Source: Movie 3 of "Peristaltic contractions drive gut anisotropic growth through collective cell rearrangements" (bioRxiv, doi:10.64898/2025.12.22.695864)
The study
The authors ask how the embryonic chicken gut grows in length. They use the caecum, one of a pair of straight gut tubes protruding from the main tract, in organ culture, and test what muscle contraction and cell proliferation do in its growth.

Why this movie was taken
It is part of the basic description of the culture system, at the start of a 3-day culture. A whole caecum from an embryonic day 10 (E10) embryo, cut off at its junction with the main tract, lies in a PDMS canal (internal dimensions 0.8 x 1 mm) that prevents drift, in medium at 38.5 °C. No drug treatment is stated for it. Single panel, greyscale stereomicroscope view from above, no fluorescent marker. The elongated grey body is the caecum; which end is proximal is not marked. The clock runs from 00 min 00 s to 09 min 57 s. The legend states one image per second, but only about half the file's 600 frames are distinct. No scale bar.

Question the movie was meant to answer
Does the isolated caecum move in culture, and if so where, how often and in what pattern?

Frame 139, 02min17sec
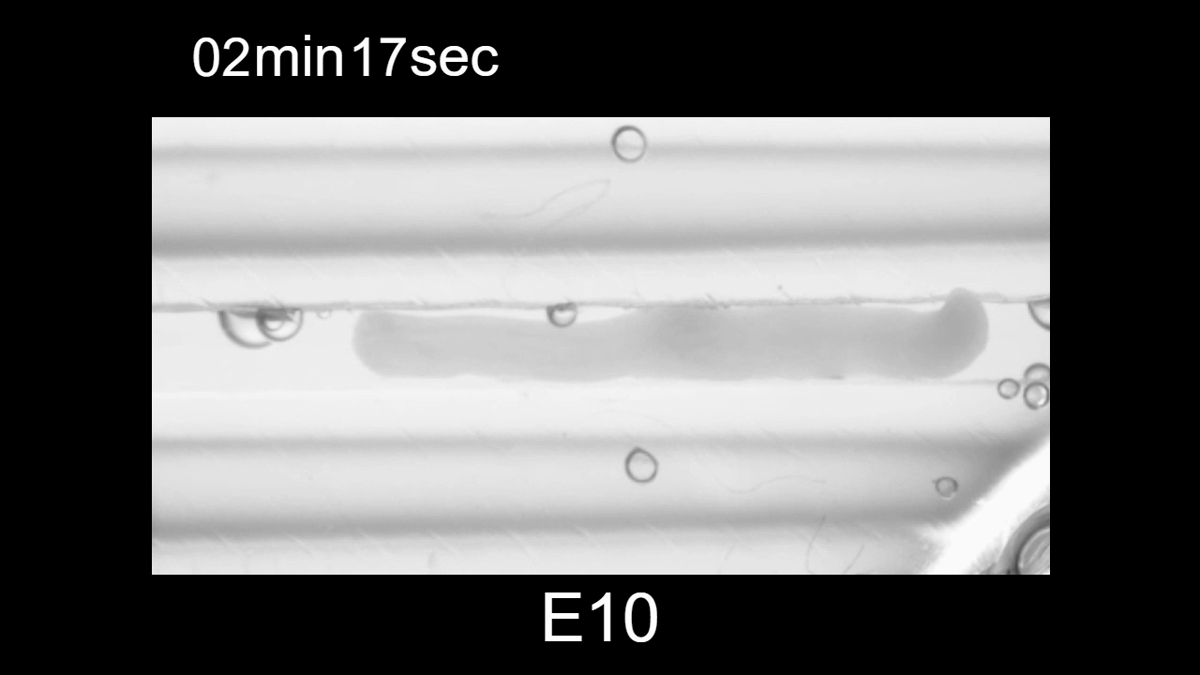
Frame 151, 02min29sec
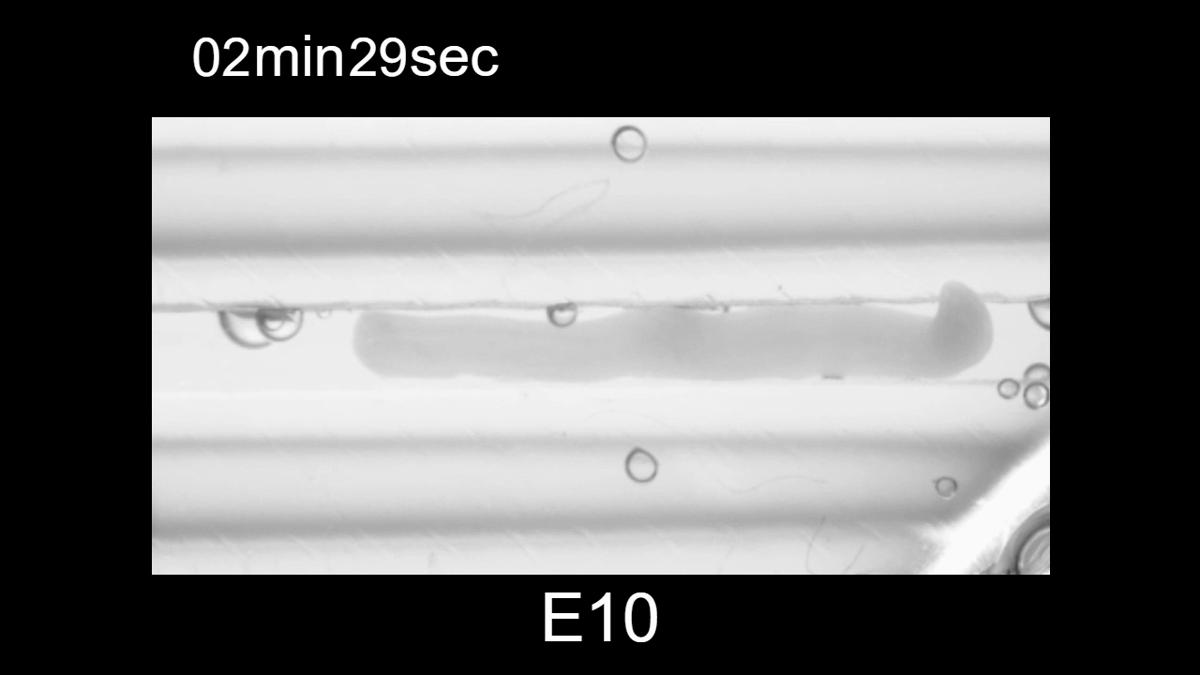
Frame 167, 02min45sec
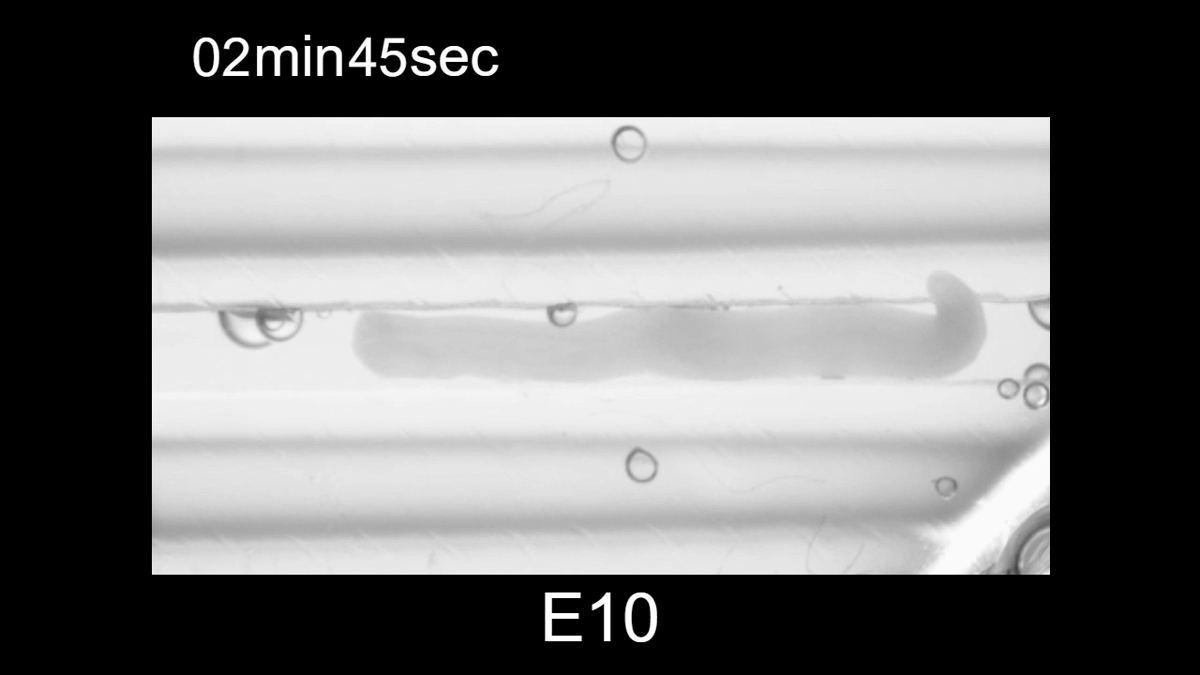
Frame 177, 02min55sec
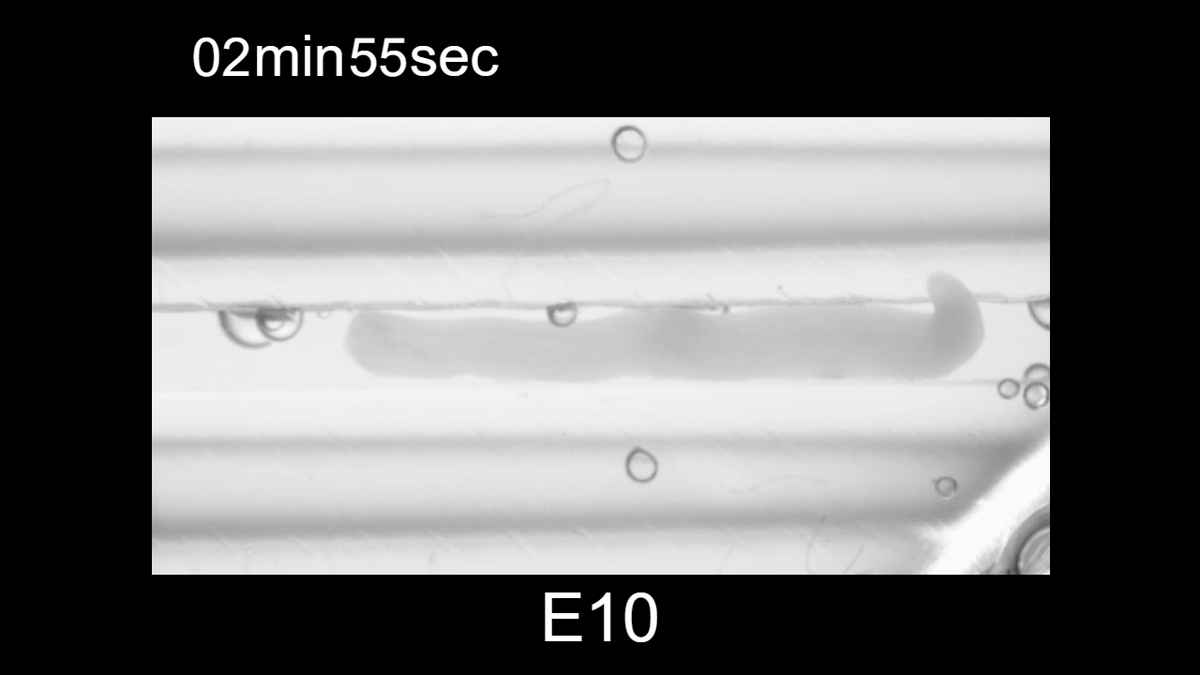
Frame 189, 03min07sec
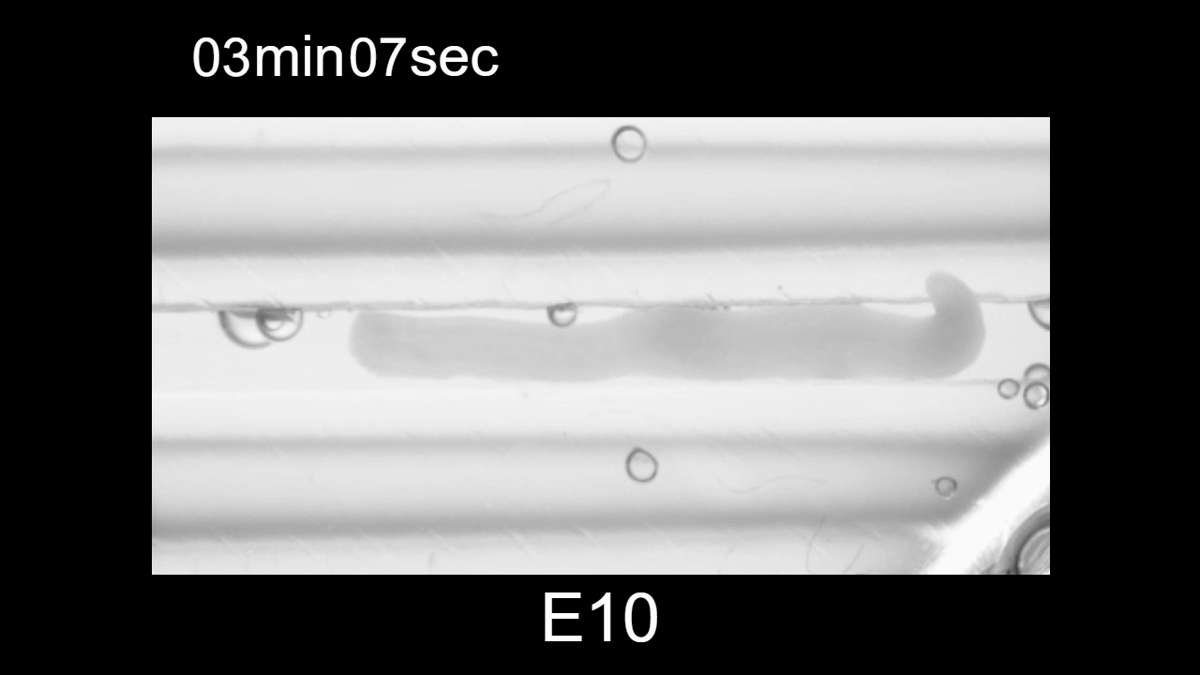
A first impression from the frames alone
The distal starting site fires only in two bouts, each opening as a wave from the other end arrives and slowing in a similar way before stopping. In the notes, the two waves from the uncurled end that reach the curl (about 02:17 and 05:23) are each followed by a bout. Starts fall at 02:17, 02:26, 02:35, 03:04, 03:36 and at 05:33, 05:44, 06:19. Intervals are about 9, 9, 29, 32 s and then 11, 35 s, so both bouts begin near 10 s spacing and stretch to about 30 s. No distal start occurs before the first arrival, for about 117 s between bouts, or after 06:19, when no further wave reaches the curl. The first wave, which fades just short of the curl, triggers nothing. This goes further than the summary, which counted 03:04 and 03:36 as evidence against triggering; they could be late members of an evoked bout. Inference: arrival, or the filling of the tip it causes, may leave this muscle excitable for about a minute. There are only two bouts, the first start coincides with arrival, and the 06:19 start lies nearer mid-length.

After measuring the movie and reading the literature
Arriving gut wave sometimes followed by return contractions
In one 10-day chick caecum in culture, both of the contraction waves that reached the far tip were followed within about 10 seconds by a short run of contractions starting near that tip, but across the movies most arriving waves are not followed this way and older and younger caeca contract at the tip with no wave arriving.

No movie here tests cause: nothing in them paces the proximal half, removes it, or stretches the tip. What can be said is a timing pattern in one E10 caecum, partly echoed in one E11 caecum.

Kymographs of Movie 3 show waves leaving the cut, proximal end every 26-103 s and mostly dying near mid-length. Three cross into the thicker distal half. One fades before the curled tip and nothing follows. The other two reach the base of the curl at about 131 and 321-330 s, and both (2 of 2) are followed within 15 s by a contraction that starts near the tip and runs backwards, opening bouts at about 137, 147, 157, 181, 213 s and 331, 344, 379 s. There are no distal starts before the first arrival or for 118 s between bouts. The first reader's timing is right. The starting point, however, wanders over about 100 px, the shared slowing rests on two intervals, and the whole organ is silent after about 500 s. Shift tests chosen after the event give p from 0.013 to 0.11.

The other movies narrow the claim. In Movie 2 (E11, attached) waves run from base to tip. In one caecum 2 of 7 are followed 6-10 s later by a contraction that starts mid-distally and spreads both ways; a third distal start comes 30 s after an arrival. In the other caecum neither of two arrivals gives a clear early return; a return pair comes 65-75 s later. In Movie 4 (three days later) 4 of 5 tip starts have no arrival in view before them, and two late arrivals evoke nothing in the last 25 s. In Movie 1 (E9) the tip contracts by itself. Overall 4 of 13 arrivals are followed by a clear early return, so arrival is neither necessary nor sufficient.

I infer a distal pacemaker with irregular rhythm that an incoming wave can sometimes set off early; coincidence is nearly as likely. In the second bout the return front may form on the inner wall while the incoming front still travels in the outer wall, which would suit re-entry, but these are silhouettes of a bending tip, and filling or bending could equally excite it.

The paper's passages on whole caeca do not discuss this. Its E10 kymograph, which does not match the file, plots one arrival with an immediate return and also late distal starts without arrival. The nearest work, PMC11903454, reports pacemakers at both caecal ends and resetting by imposed contractions; arrival-triggered contraction is known for the cloaca. What is left as new is a few early return beats where resetting would predict delay.

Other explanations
1. Independent, bursting distal pacemaker, timing coincidental (about 0.4). For: only two arrivals; tip starts without arrival in Movies 1 and 4 and probably in the published E10 kymograph; a wave can reach the tip only when it is quiet, which biases arrivals to just before bouts. Against: close latency in both bouts and Movie 2's two early beats.
2. Local re-entry around the tip or circumference (a mechanism within the best account, about 0.15). For: repeats of about 10 s, apparent V at the inner wall. Against: silhouettes only, out-of-plane bending, wandering origin, later gaps of 24-35 s. Untested.
3. Mechanical: filling, bending or contact with the canal wall excites the tip (within the best account, about 0.2). For: the tip bends and swells around arrival; tapping evokes contraction in E12 P2 fragments (PMC11903454). Against: Movie 4's tip bends without arrival-locked bouts. Untested.
4. Artefact of repeated frames, drift or focus (<0.02). Against: fronts seen in mid-body intensity and lower edge at many noise SDs, while bubbles and canal stay put.
5. Recovery after handling or cooling (about 0.1, for the overall rundown to silence after 500 s). It would not set the latencies.

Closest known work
Nearest: PMC11903454 (opened; results on origins, resetting and passing waves read). Same group and organ: high origin rates at both ends of the caecum, many P1 waves vanish near D3 and few reach the end; a tapped contraction delays the next spontaneous one (E12 P2), and passing waves suppress latent rhythm. Same: two end pacemakers that interact. Left as new: in some E10-E11 events an arriving wave is followed by an early extra distal contraction rather than a delay (4 of 13 arrivals here).
PMC10245550 (opened, passages): optogenetic hindgut waves trigger cloacal contraction on arrival; different organ, no backward-running bout.
PMC8874353 (opened, passages and caecum section): caecal origins scattered and sporadic at E8 and E12; hindgut arrival coupled to cloacal contraction (95.7%). No caecal return bouts described.
PMC9465477 (opened in full): stochastic nucleation with a 10-60 s refractory period; explains wandering origins, does not predict early re-firing behind a wave.
PMC5319669 (opened, passages): nucleation and annihilation, caecal motility from E9; no reflection in those passages.
Three searches aimed at re-entry or spatiotemporal maps found no matching gut paper; re-entry of gut slow waves is recalled, not tested.

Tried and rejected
The shift test on Movie 2's lower caecum (p=0.03 and 0.013) is withdrawn: I had listed the contraction at 519 s as an arriving wave, but it starts at x~115 at about 510 s and is absent at x=150, so arrivals are 7, distal starts 3, and the test was not rerun.
Upper-edge tracking is unusable left of x~875 because tissue touches the wall. Strip kymographs hint at wall asymmetry but tip bending confounds them. Movie 1 is dominated by tugging from the main tract, so its tip starts were not counted. Movie 4's last kept frame is black and was dropped. I first read Movie 2 in the wrong direction: waves run base to tip. Movie 5's five contractions and Movie 8's light-evoked ones look single, with no afterbeats, but these are proximal fragments, and Movie 8's clock was not read frame by frame.

